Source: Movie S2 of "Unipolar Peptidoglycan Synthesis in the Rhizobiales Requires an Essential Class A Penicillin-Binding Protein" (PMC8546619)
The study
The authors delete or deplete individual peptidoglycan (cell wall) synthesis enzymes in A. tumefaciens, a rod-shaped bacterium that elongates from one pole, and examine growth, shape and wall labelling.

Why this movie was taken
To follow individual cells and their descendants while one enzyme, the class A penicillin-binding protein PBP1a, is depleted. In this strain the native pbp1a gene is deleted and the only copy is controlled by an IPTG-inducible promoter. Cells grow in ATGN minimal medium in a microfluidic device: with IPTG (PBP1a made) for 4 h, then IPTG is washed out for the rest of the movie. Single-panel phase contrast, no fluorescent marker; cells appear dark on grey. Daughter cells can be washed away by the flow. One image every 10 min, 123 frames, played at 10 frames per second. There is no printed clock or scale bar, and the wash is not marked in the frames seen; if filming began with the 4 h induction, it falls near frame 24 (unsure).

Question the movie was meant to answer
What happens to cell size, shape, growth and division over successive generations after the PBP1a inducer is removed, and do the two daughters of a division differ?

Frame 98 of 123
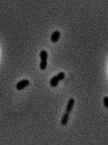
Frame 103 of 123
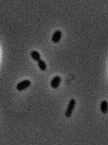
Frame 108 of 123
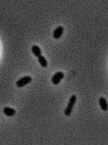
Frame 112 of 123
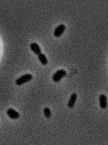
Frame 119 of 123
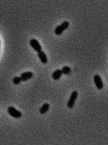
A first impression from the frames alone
A constriction reaches a thin neck, stalls for hours and may partly fill in while both halves grow. Seen: the waist is clear by 970 min and a thin neck by about 1010-1060 min. The halves are still joined at 1220 min. The pair keeps lengthening, and in the close-ups the notch looks broader and shallower from about 1150 min than near 1040 min, although blur limits this. Neither half starts its own clear constriction. Established: septal closure, outer-envelope constriction and hydrolytic splitting are separate steps. Inference: the septum may be sealed but uncut, with wall growth beside it widening the junction, or the constriction may have stalled open and relaxed. Relaxation of an advanced constriction would be the more surprising outcome.

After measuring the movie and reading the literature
Pinched bacterial daughters stay joined for hours
In one bacterium losing a wall-building enzyme, the dividing waist pinched as deeply as in cells that part within 20 minutes, but the two halves stayed end to end for nearly four hours and kept growing; the slight later thickening of the waist does not show that division ran backwards.

The decisive tests could not be run: there is no induced control in the flow chamber and no marker to show whether the two halves share cytoplasm. What follows concerns one pair.

Its waist forms from frame 95 and is thinnest at frames 105-107, with a neck 0.27-0.32 as dark as the flanks. Other cells reach that depth just before parting: 0.28 at frame 39, 0.31 at frame 78, 0.29 at frame 98. All 10 necks whose end was filmed stayed below 0.45 for only one or two frames; this one did so for 24 and was still joined when filming stopped. Meanwhile the pair grew from 20.5 to 27.5 px. Narrowing itself was not slow. The long stall is thus real, 1 of 14 necks, and lies in the last step.

The filling in is slight. The neck ratio rises from 0.31 to about 0.39, some 0.7 px, robust to background and threshold choices. But it is mostly a single step at frame 108, tracks sharpness, and the notch does not lengthen. Daughters seen apart at frame 58 and touching at frame 59 read 0.45, so contact can look this thick. Reversal is not needed, though a fine open bridge would be invisible.

Several measurements restrain the alternative too. Late bending follows the step, and similar bending was measured when the cell was plainly joined. Simulated flat contact is thicker than the neck seen. Depleted cells largely lose polar precursor label, so new-pole growth pushing at the junction is conjecture.

Why the delay? Resident necks lasted under three frames in 7 of 7 cases up to frame 100, and at least three in 4 of 4 later ones, but three of those are cut off at 3-6 frames and the comparison was chosen afterwards. That pattern would fit an effect of late depletion. Loss of a class A enzyme's activity delays separation in Acinetobacter, and Tol-Pal genes change late in this depletion. Against it, a thinner cell that drifted in, of unknown history, parted at once 3 of 3 times, once at frame 111. Slower generations (Fig. S4B) could explain the short late necks, and wall adhesion could hold finished daughters.

Fig. S4 ends at this cell's birth, and neither the text passages read nor Figs. 1, 3, 4 measure how long pairs stay joined. I take it as a delayed parting after a full or nearly full constriction, cause untested. Relaxation of a division is possible but unsupported.

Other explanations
(1) Constriction stalled with an open channel and partly relaxed: about 0.10. FOR: small sustained neck rise, 1 of 1. AGAINST: step then plateau far below 0.83, no axial broadening, contact reads as thick. Not excluded: a simulated bridge up to 1 px radius changes the neck by only about 0.04-0.10 px. Necessary test, dye or GFP exchange across the neck, cannot be run.
(2) Stalled open without relaxation: about 0.20; phase contrast does not separate it from (1) or a sealed septum. These three (0.70, 0.10, 0.20) are exclusive.
Causes of the delay, not exclusive with the above: (3) Late PBP1a depletion delays separation: about 0.35. FOR: 0 of 7 resident necks up to f100 lasted 3 frames, 4 of 4 afterwards did (Fisher p=0.003, post hoc, one related lineage). This corrects my earlier view that prompt splitting of sisters spoke against it: those splits were all by f101. AGAINST: a thin drifting-in cell of unknown history parted in 1 frame in 3 of 3 necks, one at f111; 3 of the 4 late necks are censored at 3-6 frames. (4) Generation slowing: Fig. S4B falls from about 0.47 to 0.19 per h, which would stretch 1-2 frames to about 3-5, enough for the three short ones but not for 24. (5) Adhesion to the wall or weak flow: about 0.35; permanent adhesion is documented, daughters of the thin cell still parted at f111. (6) Focus or compression as the source of the neck rise only: about 0.25.

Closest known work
Nearest: PMC8545086 (opened), A. baumannii PBP1A mutants: septum forms and cell constricts but daughter separation is delayed, giving chains. Same: class A PBP and late joined daughters. Left as new: at most one hours-long case in a pole-growing species, cause untested. PMC9731437 (opened): same depletion; surface spreading after about 6 h, Tol-Pal genes changed at 16 h; no lasting necks in passages read, and spreading apart runs against a general failure to part. PMC8416486 (opened): A. tumefaciens LytM/AmiC; daughters normally regrow from new poles; loss of the regulators did not give classical non-separation. PMC7327166 (opened): Tol-Pal in S. meliloti, discusses its role in separation. PMC7822825 (abstract only): RgsS and AmiC. PMC8546619 (source, opened).

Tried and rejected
Pushing at the new poles as explanation of the neck rise: demoted, since bending follows the step by about ten frames and polar label is lost in depleted cells. Prompt splitting of sisters as evidence against a depletion effect: withdrawn, all those splits precede f102. First draft's 1-3 frames for resolved necks: corrected to 1-2. Capsule simulation as calibration: sharpness 0.3-0.4 vs 0.7-0.8, qualitative only. Axial broadening and the 1150 min onset: not found. Other movies as controls: unsuitable. Searches for reversing constrictions: no matching title.

